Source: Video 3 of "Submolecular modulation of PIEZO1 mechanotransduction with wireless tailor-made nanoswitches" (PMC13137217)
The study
The authors make magnetic, molecularly imprinted polymer nanoparticles intended to bind chosen parts of PIEZO1, a mechanosensitive channel in the cell membrane. They apply magnetic fields to cultured cells and test how the cells respond.

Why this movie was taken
It is a control for the live calcium experiments. Human endothelial cells (EA.hy926 line) carry either no nanoparticles or biotin-imprinted nanoparticles, which are not made to bind PIEZO1; the caption does not say which. Cells are loaded with the calcium dye Fluo-4 (shown in cyan, brighter when calcium rises) and filmed by TIRF microscopy, which favours signal at or near the membrane by the glass. A tip made of stacked permanent magnets is brought close to the cells without touching them. The grey rod with yellow marks drawn on later frames is probably a symbol for this tip. Single panel. Recordings were made at 100 ms intervals for about 1 min, with the tip approached about 20 s in; this clip may be trimmed. Original field about 140 µm wide; no clock or scale bar is visible.

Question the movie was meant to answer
Does the calcium signal in these control cells change when the magnetic tip is brought near, and if so, where and for how long?

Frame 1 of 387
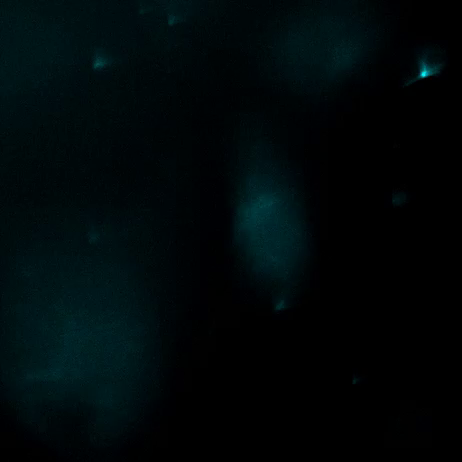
These endothelial cells are seen before the magnet symbol appears, each with its own level of diffuse Fluo-4 signal; one image cannot show whether their calcium is resting, rising or falling. At rest, endothelial cells hold free calcium near 100 nM, roughly ten-thousandfold below the outside medium, using plasma-membrane and ER pumps. When membrane tension opens PIEZO1, calcium runs down that gradient, and release from the ER can amplify the rise. The experiment asks whether the approaching magnet alone, or its pull on particles not made to bind PIEZO1, is enough to start this. Any particles would be invisible here, so the frame cannot say which control this is.

One elongated cell in mid-field, about 20 by 55 µm, carries moderate signal, strongest in its body. The broad lower-left cell is nearly as bright at its centre and well filled, while the upper-left and upper-right cells are fainter. The broad cells are blurred, probably because much of their cytoplasm lies above the thin layer TIRF excites best. The brightest structure is a compact spot with thin arms near the upper-right cell, probably a process or attachment foot pressed to the glass, or a cell remnant. Fluo-4 brightness also depends on dye load and glass contact, so changes within each cell will tell more than these differences.

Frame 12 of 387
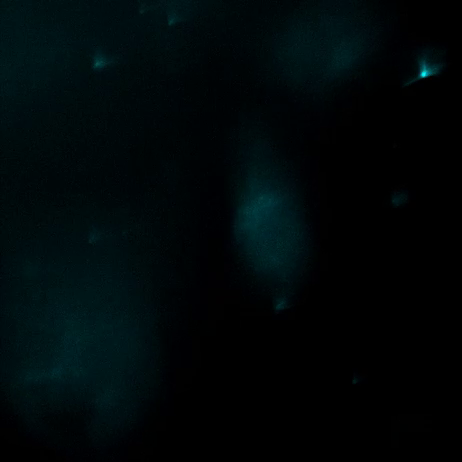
The broad lower-left cell is losing calcium signal from the outset: its Fluo-4 falls smoothly by about 12% over these few images. The elongated cell loses about 5% in its body. The upper-left cell and the small anchored spots stay level, so a lamp or focus change explains the fall poorly, and bleaching should not single out one cell. The lower-left cell is therefore probably clearing calcium that was raised before the clip began, with ER and plasma-membrane pumps outpacing entry. The baseline is not a resting one in every cell.

No cell shows a flash or a spreading front. Each recorded image is held for three frames of this file, so frame counts do not give seconds directly; only four or so distinct images have passed. The bright spot near the upper-right cell keeps its position, its arms and its brightness, which fits something anchored to the glass rather than a local calcium spike.

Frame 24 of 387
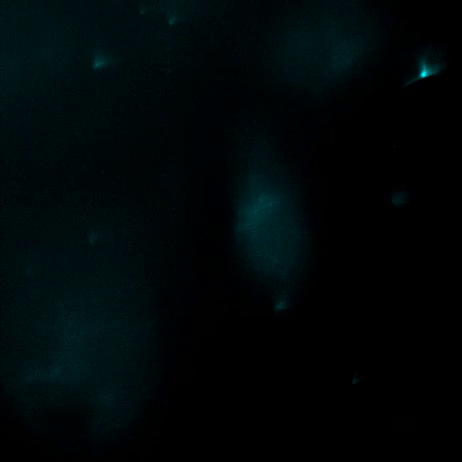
The lower-left cell continues to lower its calcium: its Fluo-4 drops by another 16% over these four images and is now about a quarter below its starting level. The elongated cell dims by about 7% in its body too. The upper-left cell stays flat and the upper-right cell loses only about 3%, which is the scale that bleaching could account for. The fall in the lower-left cell is many times its image-to-image flicker and smooth, so pumps clearing an earlier load remain the best reading; the event that raised it lies before the clip.

The elongated cell tapers at its lower pole to a small bright point that stays fixed, probably where the cell tip is held against the glass and brings dye-filled cytoplasm into the TIRF layer. Its steady brightness while the cell body dims argues against a focus change. With no magnet yet in view, these cells already change calcium on their own, which any later response must be judged against.

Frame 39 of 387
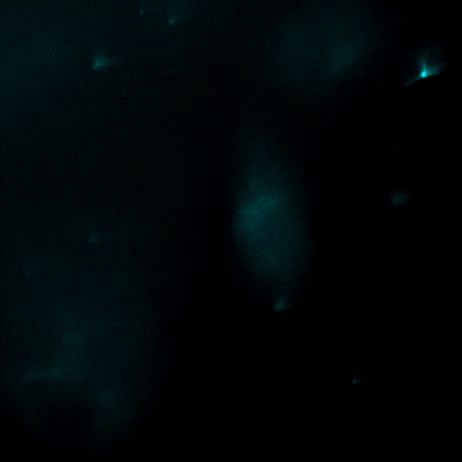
The lower-left cell keeps clearing calcium, with Fluo-4 down a further 17% and now nearly 40% below its start, so its body looks patchy and a streak above a dark patch stands out. The elongated cell reaches its low point in the middle of this interval and then turns: its upper taper gains about 11% while its body is only levelling off. A rise beginning at one end before the body suggests calcium entering or being released there first, although it is still small.

Both changes happen before the magnet symbol. Cells moving in opposite directions cannot share a lamp, bleaching or focus cause, and the anchored spots hold their brightness. The simplest reading is that at least two of these cells are in different phases of spontaneous calcium activity, such as the slow oscillations that ER release and pumping can sustain. That matters for the control, because a rise soon after the magnet could simply be a cycle already under way.

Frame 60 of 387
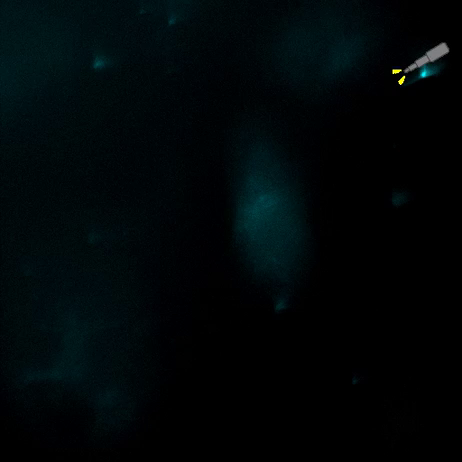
The elongated cell is already raising its calcium when the magnet symbol appears in this image. Fluo-4 in its upper taper climbs by about a third during the interval and the body follows with about 13%, so the rise spreads from the taper into the body. The upper-left cell gains about 8%, also starting before the symbol. The lower-left cell is still falling, by 13%. These rises therefore cannot be reactions to the magnet if the symbol marks its arrival; they more probably belong to spontaneous cycles, with each cell in its own phase.

Cells themselves are barely magnetic, so without particles the field should exert almost no force; biotin-imprinted particles could still tug on the membrane if some stick nonspecifically. The moving tip could also stir the medium, and shear is known to activate endothelial PIEZO1, so this control covers that too. The symbol is the only evidence here for when the tip arrived.

The symbol partly covers the bright armed structure, so its altered outline is not retraction. Only 20 images precede it, so with a 20 s approach the recording was probably trimmed or thinned.

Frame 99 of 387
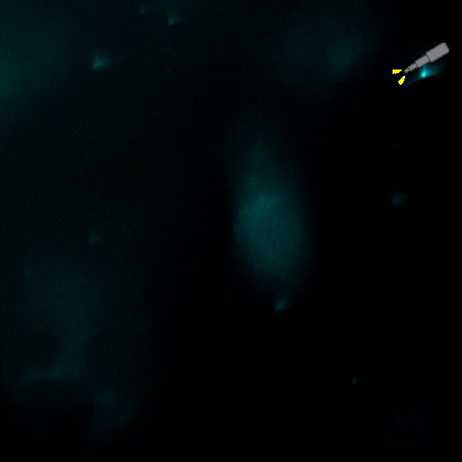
The elongated cell completes a clear calcium rise over these 13 images and reaches a crest, its body about a third brighter than at its low point. Its upper taper had already levelled off when the symbol came, while the body and then the lower end kept climbing, so this is the same rise spreading down the cell rather than a new one. Its course shows no jump at the symbol. The upper-left cell follows a similar course, gaining about 17% to its own crest.

The lower-left cell stops falling about five images after the symbol, at roughly half its starting signal, and then its upper part, the side toward the upper-left cell, brightens by half while its centre stays dim. That one-sided start looks like the beginning of a calcium wave. It comes after the magnet step, so stirred medium or the field cannot be excluded as a trigger from this cell alone. But its neighbours were already rising, and it was coming down from an earlier high, so the next turn of a spontaneous oscillation is more likely.

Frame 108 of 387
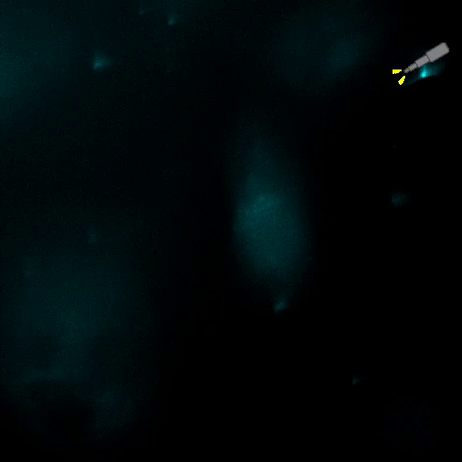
A calcium wave is crossing the lower-left cell. In these three images its bright upper part gains another 24% and the middle of the cell now rises by about 29%, while the half facing the elongated cell and the lower end have barely begun. The boundary between bright and dim cytoplasm moves toward the lower end, past the level where only the streak was visible before.

A moving front that keeps its strength is what regenerative release predicts: calcium from one cluster of ER channels sensitises the next, so the signal relays itself rather than thinning out by diffusion. IP3 receptors are the likely channels here, though nothing in the clip identifies them. Entry through PIEZO1 all over the membrane should instead lift the whole cell at about the same time. The elongated and upper-left cells sit at or just past their crests and the anchored spots stay steady, so neither lamp nor focus can produce this front.

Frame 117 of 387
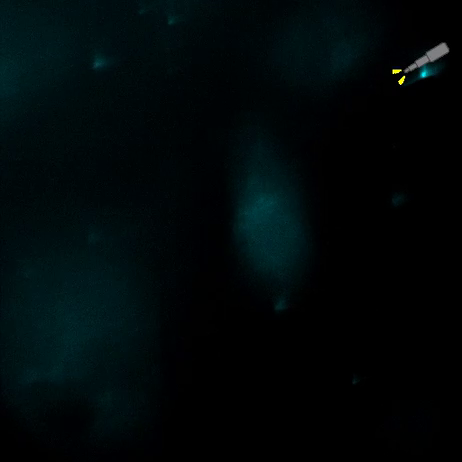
The calcium wave moves on through the lower-left cell. Its upper part is nearly full, adding only 7%, while the middle gains about 30% and the half facing the elongated cell starts to rise, by nearly 40% from a low base. The same rise thus appears in turn along the cell, which separates a travelling wave from a general brightening. The cytoplasm over the streak also fills, so the streak stands out less.

The front meets the far half later than the near half, so the wave crosses obliquely from the upper outer part. In other endothelial cells, such waves are carried by calcium-induced release from the ER, and this steep local upstroke at each place fits that. The elongated cell has passed its crest and slips by about 2%, and the upper-left cell does the same. Their fall while this cell rises shows that the cells are out of step, as expected if each has its own release and refilling cycle.

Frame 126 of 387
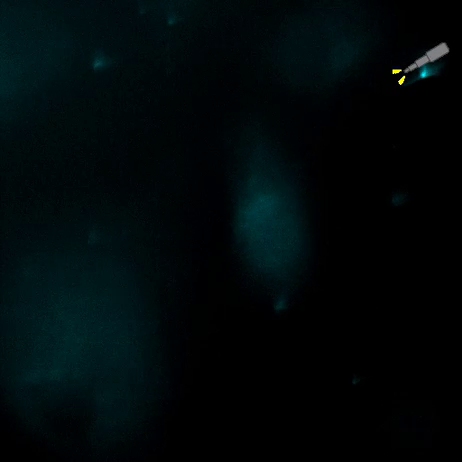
The calcium wave is now reaching the far side of the lower-left cell. The half facing the elongated cell brightens by about 60% in three images and the lower end begins to follow, whereas the upper part, where the wave began, has almost stopped rising. The cell as a whole gains about 16%. The upper part holds its high signal behind the front, so release or entry there still matches removal by the pumps; the wave leaves the cell loaded rather than passing as a narrow pulse.

The dark patch near the lower edge remains the dimmest part but brightens too, which suggests that some cytoplasm lies above it. The elongated cell continues its slow decline, about 3% in the body and 6% in the upper taper, so its calcium is being cleared while its neighbour fills. Its upper taper rose first and is also falling faster, as expected if recovery follows the order of release.

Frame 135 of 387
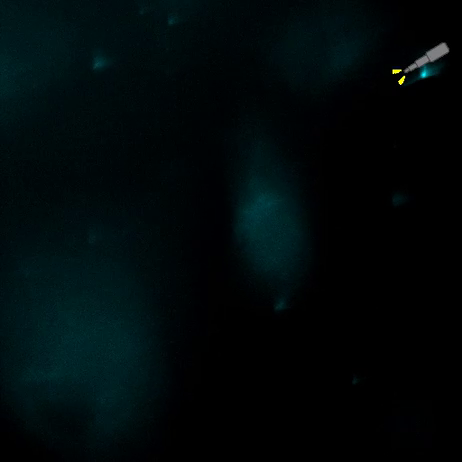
The calcium wave has crossed the lower-left cell. The half facing the elongated cell gains a further 30% and the lower end, including the dark patch, now rises steeply, while the upper part adds only about 3%. The midpoint of the rise travelled about 33 µm from the upper part to the lower end in ten recorded images. If successive images are 100 ms apart that is about 33 µm/s; if the clip spans the full minute of recording it is nearer 7 µm/s. Waves in chains of human endothelial cells average about 17 µm/s (PMC3531288), so either is plausible.

Uneven filling here reflects the order in which the wave arrives, not the cell settling toward the glass: the small anchored spots neither brighten nor move. The elongated cell falls by another 3% and the upper-left cell by about 1%, so the rise stays in one cell. A wave of this kind, tens of images after the cell's previous high, fits spontaneous oscillation better than a direct response to the magnet.

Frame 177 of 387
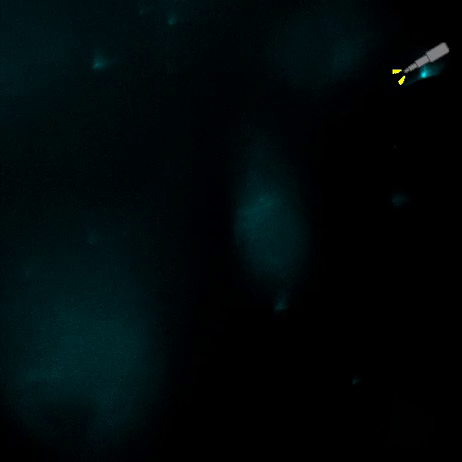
The lower-left cell reaches the crest of its calcium rise near the middle of this interval, at about 2.4 times its low point, and then starts down, losing about 8% by the end. The half facing the elongated cell, filled last, had risen more than threefold. The crest is rounded and the decline slow, as when ER and plasma-membrane pumps gradually overtake release. A strong cell-wide calcium rise therefore does occur in this control, but as a wave with a delayed start, not at the symbol.

The elongated cell falls by about 18% and the upper-left cell by about 13%; both had crested earlier, so they are clearing their own loads. The upper-right cell loses only about 7%, the part that bleaching could explain in the others. The anchored spots change little, so focus is not responsible. Falls that follow individual crests in each cell support separate calcium cycles rather than a common optical drift.

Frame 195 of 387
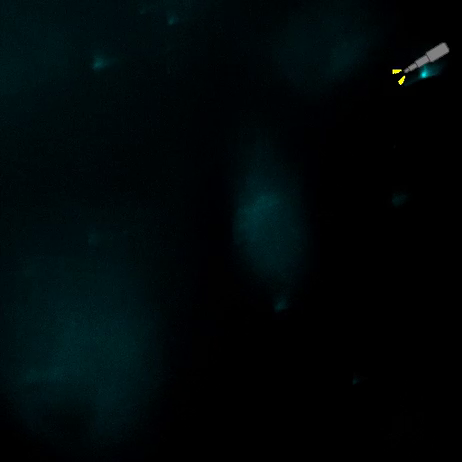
The lower-left cell is clearing its calcium load: Fluo-4 falls by about 13% over these six images, in every part of the cell. A decline throughout the cytosol is what pumping back into the ER and out of the cell should give, and it is far smoother and slower than the front that raised it. The streak above the dark patch becomes easier to see as the surrounding signal drops, probably because that strip lies close to the glass and is excited best.

The elongated cell is also near the bottom of its decline, losing about 5%, and the upper-left cell settles to about its starting level. The anchored spots hold position and brightness, so this is not a focus change. Slow decay after a fast rise is the usual shape of endothelial calcium transients, because release is regenerative while the pumps work at a limited rate. None of these changes marks a new event from the magnet, which has been in place throughout.

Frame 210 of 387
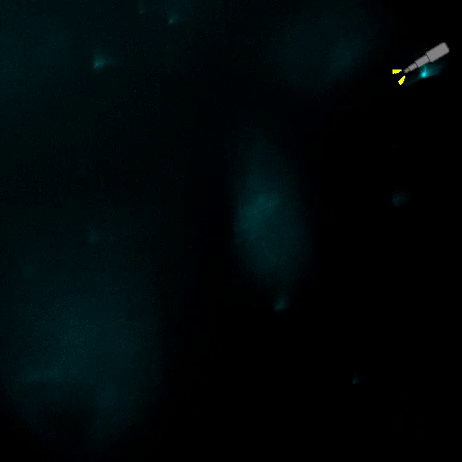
The lower-left cell keeps lowering its calcium, by another 14% over five images, and the loss again runs through the whole cell rather than only its blurred upper part. The elongated cell reaches its second low point, nearly a third below its crest, and the upper-left cell lies level near its starting signal. With two cells at their low points and one still descending, the cells have kept their separate phases since the clip began.

The anchored structures stay bright while the cytoplasm fades, so they look crisper mainly because the haze around them is dropping. A focus change is not needed, since falls in the different cells do not run together.

The magnet has now been in place for about 50 images. PIEZO1 in overexpressing cell lines often inactivates quickly under a held stimulus, but native endothelial PIEZO1 largely lacks this inactivation (PMC7539531). A tension lasting as long as the magnet would therefore be expected to sustain entry, and falling calcium in all three cells speaks against strong sustained entry.

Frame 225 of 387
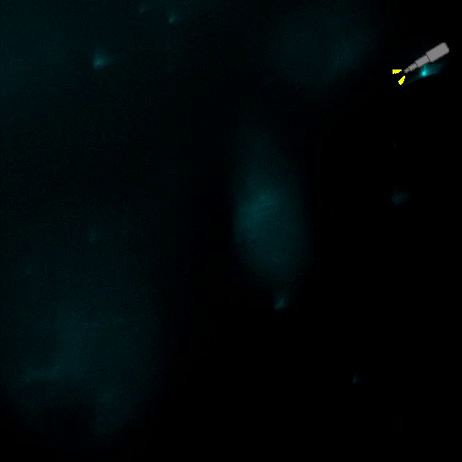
The lower-left cell continues its calcium recovery, with Fluo-4 down about 16% over these five images, again across the whole cell. The elongated cell has stopped falling; its upper taper gains about 4% while its body is level, a small but familiar sign, because its earlier rise also began at that end. The upper-left cell is still at its low level. The cells thus remain out of step.

The anchored spots all move the same way by about 0.4 µm, from one side of the field to the other. Such common motion means stage or sample drift, since a cell tugged by particles or contracting by itself should move relative to its neighbours. The shift begins well after the magnet symbol appeared. The spots do not dim or blur with it, so it does not explain the lower-left cell's fall. The magnet causes no visible local deformation here, but membrane strain too small to see could still act on PIEZO1.

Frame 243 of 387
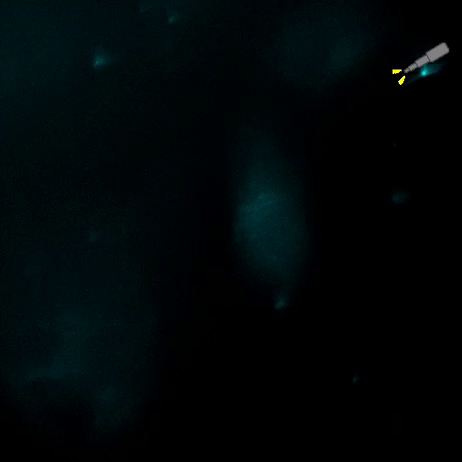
The elongated cell begins a second calcium rise: Fluo-4 in its upper taper gains about 11% and in its body about 7% over these six images. The magnet symbol has been unchanged since it appeared, so nothing visible prompts this rise, and it starts much as the first one did. That makes a repeating, spontaneous cycle the most likely source, with each release followed by pumping, refilling of the ER and recovery of the release channels before the next.

The lower-left cell goes on clearing calcium, losing another 16%, and its body is again patchy, with the streak and central band left standing out. The upper-left cell has passed its low point and gains perhaps 2%. One cell rising while its neighbour falls rules out bleaching, lamp drift or focus as the main cause. The common drift of the anchored spots continues, now about half a micrometre in all, too little to carry a cell this size out of view of the TIRF layer.

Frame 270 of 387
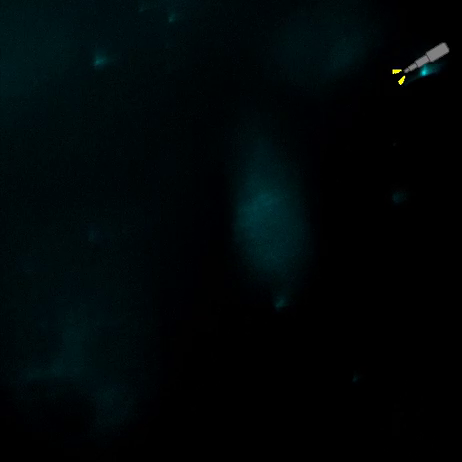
The elongated cell's second calcium rise is well developed: over these nine images its upper taper brightens by about 18% and its body by about 12%. The upper-left cell joins, gaining about 7%. The two rise in much the same order as before, the elongated cell slightly ahead. With the magnet already in place for the whole interval, this repetition weakens any link between the earlier rises and the tip's arrival.

The lower-left cell loses another 14% and flattens out near the low level it had shortly after the symbol appeared. Its return to so similar a floor suggests a stable resting level that pumps restore between cycles.

The anchored spots drift slightly further together, in all by about 0.6 to 0.7 µm, and keep their brightness. Their slightly altered outlines are small beside the calcium changes, and opposite trends in neighbouring cells cannot come from a shared focus shift. Whether the cells influence one another, for example through gap junctions or released ATP, cannot be told from their timing alone.

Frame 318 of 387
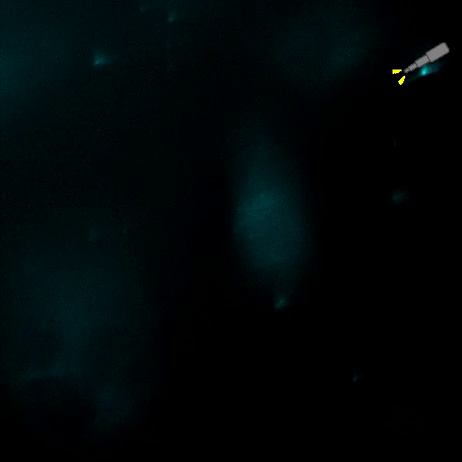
A second calcium wave starts in the lower-left cell. The cell stays at its low level for about 12 of these 16 images; then its upper part brightens by some 40% while the middle has only begun and the lower end is still dim. It starts in the same region as the first wave, about 71 images later. Two waves from one site suggest a local pacemaker, perhaps where ER release channels or IP3 production are most sensitive, and they argue against direct PIEZO1 gating at the magnet's approach.

The elongated cell passes a second crest, lower than its first, and the upper-left cell peaks shortly before this wave begins. In both rounds these cells rise before the lower-left cell, so a signal passing between cells is possible, though similar cycle lengths could give the same order by chance.

For three or four images the whole field, including areas between cells, dims briefly and recovers. That is an imaging disturbance, not a calcium fall; the wave continues to grow after it.

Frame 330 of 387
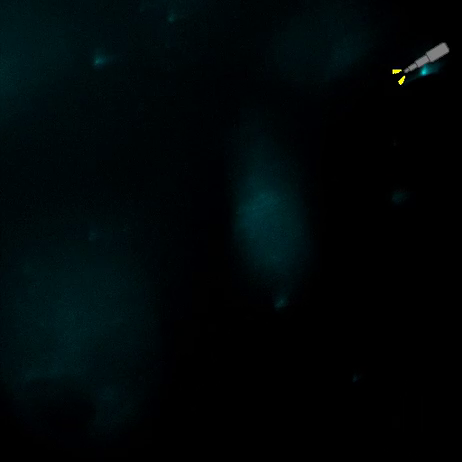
The second calcium wave travels through the lower-left cell. Its upper part adds about 11%, the middle about 31%, and the half facing the elongated cell about 24%, so the front is moving from the upper part toward the lower end as it did the first time. Its path and its order of filling repeat closely. The outline of the upper cell becomes clear because that cytoplasm is now loaded with calcium, while the dark patch at the lower end is still untouched.

A repeat of the same course is strong support for regenerative release from an excitable ER, as a slow leak or a change in glass contact would have no reason to retrace it. The elongated cell slips by about 1 to 2% and the upper-left cell by about 3%, both past their second crests. As before, they begin to fall while the lower-left cell fills, so the three cells share a slow rhythm but not a common phase.

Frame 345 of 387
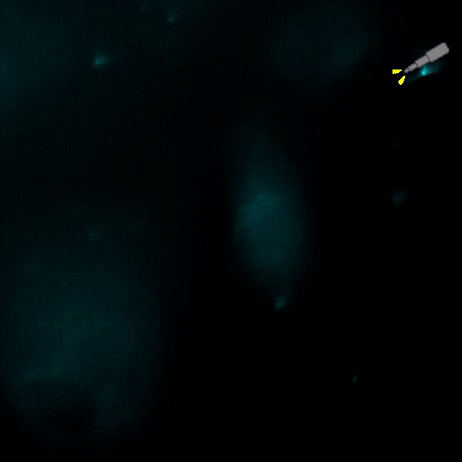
The second calcium wave is still advancing in the lower-left cell, which brightens by about 19% overall during these five images. The upper part has levelled off, while the middle gains about 23% and the half facing the elongated cell nearly 50%; the lower end and the dark patch begin to fill. The midpoint of the rise is reaching the lower end after about 12 images of travel over some 33 µm, slightly slower than the first wave. That small slowing could reflect an ER not yet fully refilled or release channels still partly refractory, though one comparison cannot establish it.

The elongated cell falls by about 3% and the upper-left cell by about 4 to 5% as pumps clear their second rise. The signal is therefore not spreading outward from the lower-left cell to these neighbours at this point; they rose before it. No new change in the magnet symbol accompanies any of this.

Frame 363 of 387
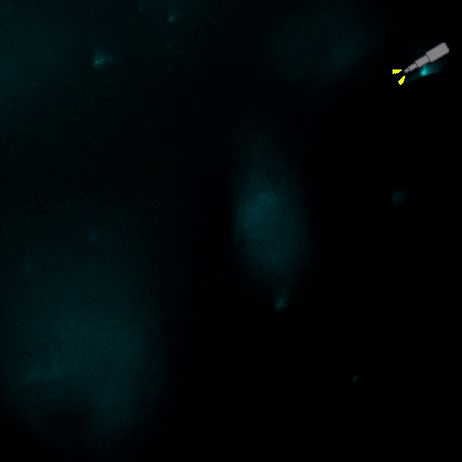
The lower-left cell completes the filling of its far side: the half facing the elongated cell gains about 35% and the dark patch area brightens, while the upper part has begun to slip by about 3%. Overall the cell gains about 10%, so the second wave is nearing its crest. The part that filled first is also the first to turn down, which is the order pumps should follow after a travelling release.

The elongated cell now falls faster, by about 11% in its body and 14% in its upper taper, the end that again led its rise. The upper-left cell loses about 1%. Bleaching contributes something to this late dimming, since even the steady upper-right cell has faded by about a third since the start, but the elongated cell's loss in six images is too quick for bleaching alone. The anchored spots keep their form well enough that focus drift is not needed. Each cell is simply at a different stage of its calcium cycle.

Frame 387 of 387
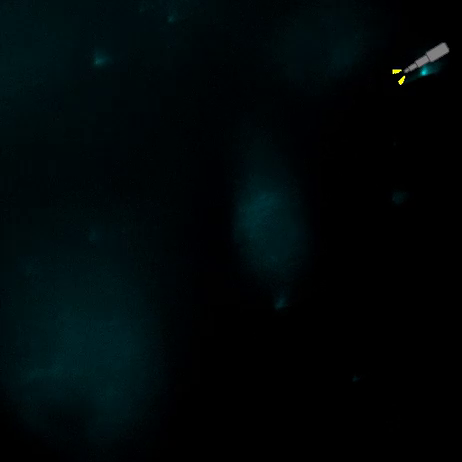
The endothelial cells end the clip still in the middle of their calcium cycles. The lower-left cell rounds over the crest of its second wave, at about twice its low level but below its first crest, and the part that filled first continues to slip. The elongated cell loses another 7% and finishes at its lowest level of the clip, and the upper-left cell falls by about 4% to its starting level. The lower second crests in the lower-left and elongated cells probably combine some bleaching with smaller release.

No cell shows a rise that begins with the magnet symbol. The elongated and upper-left cells were rising before it, the lower-left cell was falling through it, and all three cycled again while the symbol stayed unchanged. Spontaneous oscillation, probably IP3-driven, explains this better than field-induced PIEZO1 opening. A small effect on the timing or size of the cycles cannot be excluded, nor can weak local influx. Without a PIEZO1 activator the clip cannot show how these cells would respond to true channel opening.

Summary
Endothelial cells keep free calcium low with pumps and can raise it by ER release or by entry through channels such as PIEZO1. Here at least three cells go through large, slow calcium cycles that do not start with the magnet symbol. The elongated cell falls, turns up before the symbol (frame 60), crests near frame 99 about a third above its low point, falls to frame 210, rises again to about frame 294 and falls to the end. The upper-left cell does much the same, with crests near frames 93–100 and 297–300. The broad lower-left cell falls by half from the first frame to about frame 75, then fills 2.4-fold by frame 156, empties by about frames 270–305 and fills twofold by frame 378.

Each filling of the lower-left cell is a wave from its upper part to its lower end, about 33 µm in 10 images and then 12. Regenerative, probably IP3-driven, ER release fits this best. Neighbours often move in opposite directions while anchored spots stay bright, so focus, lamp or bleaching cannot be the main cause. Bleaching adds slow dimming. From about frame 207 the anchored spots shift together by about 0.7 µm, which is drift, not pulling on cells.

The file holds 130 distinct images, each mostly shown for three frames. The cycle of about 63–71 images would last about 7 s if images are 100 ms apart, or about half a minute if the clip spans the full minute.

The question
Calcium does change in these control cells, but no change begins with the magnet symbol. The elongated and upper-left cells are already rising before it and pass through it without a jump; the lower-left cell is falling and keeps falling for about five images. Its wave follows 9–13 images after the symbol, starting in its upper part and lasting until about frame 270, but an equal-course wave starts near frame 306 with no new symbol. The upper-right cell only fades.

The movie therefore argues against a strong, cell-wide response to the tip and for spontaneous oscillations. It cannot exclude a shift in their timing or size, or weak local influx. The symbol is the only evidence for when the tip arrived. The clip does not show which control this is or whether these cells could respond to PIEZO1 opening.

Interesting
Both waves in the lower-left cell start in the same upper region and take the same path, about 71 images apart. A local pacemaker, such as a cluster of sensitive ER release channels, may set them off. Confidence is high in the repeated path and low in the cause. Test by recording for many minutes without a magnet, then blocking IP3 receptors or removing outside calcium.

In both rounds the elongated and upper-left cells rise before the lower-left cell, but the lag differs and the cycle lengths are about 63, 67 and 71 images. The cells may be weakly coupled through gap junctions or released ATP, or be independent with similar rhythms. Confidence in coupling is low. Test with a gap-junction blocker, apyrase and many cell pairs.

Such oscillations could be mistaken for magnetic responses in any single recording, because a cell may happen to rise soon after the tip. Native endothelial PIEZO1 stays active under sustained force (PMC7539531), so a true response might also persist. Confidence is moderate. Compare long pre-magnet baselines, sham approaches with a non-magnetic tip, and PIEZO1-depleted cells.

